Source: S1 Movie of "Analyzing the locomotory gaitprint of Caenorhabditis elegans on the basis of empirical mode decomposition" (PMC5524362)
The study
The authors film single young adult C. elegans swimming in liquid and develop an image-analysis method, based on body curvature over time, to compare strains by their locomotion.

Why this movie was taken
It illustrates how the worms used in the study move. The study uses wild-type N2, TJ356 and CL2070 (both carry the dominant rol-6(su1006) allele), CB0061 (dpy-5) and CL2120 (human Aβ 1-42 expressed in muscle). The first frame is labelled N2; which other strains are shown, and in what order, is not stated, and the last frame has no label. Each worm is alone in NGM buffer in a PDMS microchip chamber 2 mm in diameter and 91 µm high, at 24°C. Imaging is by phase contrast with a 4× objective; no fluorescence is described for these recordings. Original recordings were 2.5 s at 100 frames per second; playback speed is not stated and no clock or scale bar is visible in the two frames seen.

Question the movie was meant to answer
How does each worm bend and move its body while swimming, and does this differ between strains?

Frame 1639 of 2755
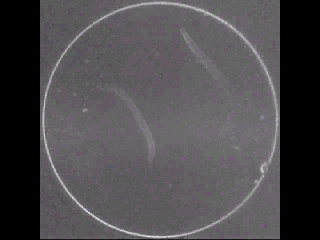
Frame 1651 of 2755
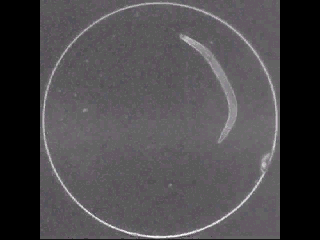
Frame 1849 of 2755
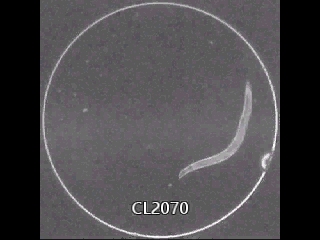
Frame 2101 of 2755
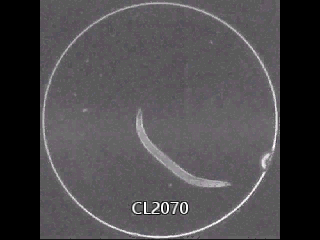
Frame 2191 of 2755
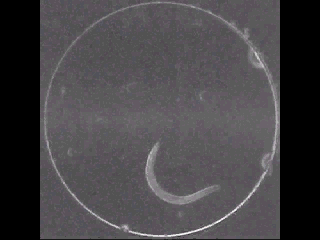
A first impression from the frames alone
The front body bends inward about twice for each two-sided swing of the tail. Frames: inward bends recur about every 10 frames in front, with almost no outward bend between them. The tail swings out and in over about 20 frames (outward near 1661, 1681, 1701, 1781, 1801). Known: rol-6(su1006) twists the cuticle and makes worms roll. Inference: dorsal and ventral strokes may both be carried to the inner side in front, so curvature is rectified and its frequency doubled, while the tail shows the true alternation. A plain one-sided bias would give one inward bend per beat. Caveat: a pose appears only about every 5 frames, so a 10-frame rhythm lies at the sampling limit and the true tail period could be an alias. Outward tail swings also become scarcer later.

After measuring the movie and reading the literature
Twisted worm bends inward twice per tail beat
In one swimming worm with a twisted skin, the front of the body bends to the same side twice during each full side-to-side swing of the tail; why it does so was not tested.

The cause proposed below was not tested: no muscle signal, no dorsal or ventral marker and no visible roll. The doubling itself is clear in one worm of one strain.

C. elegans swims by alternating dorsal and ventral bends that travel from head to tail, so each body part should bend both ways at one frequency. N2 and CL2120 in this movie do so. The CL2070 worm, which carries the roller allele rol-6(su1006), does not.

Traced in all 104 decoded frames, its last fifth swings both ways (37-38% of samples outward) while the front bends almost only inward (0-5% outward). Folded on 26 tail cycles, the tail shows one lobe per cycle and the front two inward lobes. The 2:1 locking in front (0.42-0.61) exceeds the circular-shift null; at the tail 1:1 locking dominates. The reported later scarcity of outward tail swings is not borne out (19 samples in each half).

The decoded movie samples the front rhythm at its limit, so on its own it cannot exclude aliasing. The paper's 100-fps kymogram (Fig 6A) does: about eight inward bands in front and four outward tail spots in 2.5 s. Fig 3 shows the same chamber. The text never remarks on it and calls the rollers' locomotion slow.

In the kymogram, strong and weak inward bands alternate. By my reading, strong bands run on into inward tail bends and weak ones line up with the outward spots, as expected if opposite strokes are rectified in front. A body rolling about once per stroke would do this. Against it, the two front lobes are nearly equal in the movie (3.58 and 3.94), a brightness test for roll found nothing above chance, and the match of spread to mean (0.55-0.73 against a modelled 0.70) would also fit a plain offset. A fast one-sided stroke with the tail answering every second bend remains possible. A constant bias or static twist alone would not double frequency.

TJ356, the second rol-6 worm, has one-sided bends at about 5 Hz with partly alternating strength but no clear outward tail swing, so the doubling stands at one of two rollers. S2 contains only N2, about one cycle per clip, with no doubling seen.

The nearest mechanism I opened is a 3D study in which the bending plane turns about 8.5 times slower than the stroke; rolling on agar is classical. Nine searches found no printed statement of doubled, one-sided bending in swimming rollers. What remains new is the explicit 2:1 measurement in one worm, already visible but unremarked in Fig 6A.

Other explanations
1) Aliasing from 5-frame sampling: the movie alone cannot exclude it; against, Fig 6A at 100 fps shows 8 versus 4. 0.03.
2) Ordinary bending plus a constant one-sided offset: predicts one frequency in front and tail; against, the 2:1 locking. It may add to the bias (front mean curvature 2.1-2.4 per body length). As sole cause 0.05.
3) A true ~3 Hz one-sided stroke in front with the tail answering every second one: for, the two front lobes are nearly equal in the movie and nothing identifies the active muscles; against, alternate bands differ in strength and in fate at the tail in Fig 6A, and ~3 Hz exceeds N2's ~2 Hz. 0.22.
4) Static cuticle twist without rolling: changes amplitude and sign along the body but does not double frequency. 0.03.
5) Out-of-plane helical or conical bending projected or flattened in the 91 um chamber: not separable in 2D from roll; counted within the 0.65.

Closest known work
Nearest pattern: PMC5524362 (source, opened): the same worm's kymogram contains it, unremarked.
Nearest mechanism: PMC6040744 (opened at passages): 3D motion in dilute gel fitted as dorsoventral oscillation times a turning of the bending plane ~8.5 times slower. Same: bending multiplied by roll. Differs: not a rol-6 roller, not 1:1, no one-sided doubled curvature.
PMC7341120 (opened at passages): rol-1 twists the cuticle and makes worms gyrate on agar. Differs: crawling, no curvature frequencies.
PMC12593005 (opened at passages): some wild-type swimmers flip sides after left-right bends; cites Bilbao 2018 (not opened). Differs: occasional, not rollers.
PMC2729753 and PMC4102393 (searched for roller terms): no match.
Left as new: the explicit 2:1 front-to-tail measurement in one swimming rol-6 worm. The mechanism is a hypothesis.

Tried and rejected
Left-right brightness asymmetry as a sign of roll: nothing above the shuffle null in CL2070 after removing curvature, and N2 gave marginal values around its own null (2.50 vs 2.50; 2.00 vs 1.95). Short-window peak ratios were scattered (1.62-2.06), hence phase folding. A bicoherence-type test gave only 0.42, without a null. Single-band spectral peaks exceed the 95% shuffle level in 5 of 5 bands tested, but the maximum of 500 shuffles in only 2 of 5. Tail band 1's 2:1 locking is marginally above its null (0.08 vs 0.07). TJ356's front is aliased in the decoded movie and its apparent wave direction unreliable; one band near the presumed half rate (~0.44) was seen at only one end and is weak. The N2 2f/f ratio of ~0.3 is probably leakage, because 2f folds beside f.

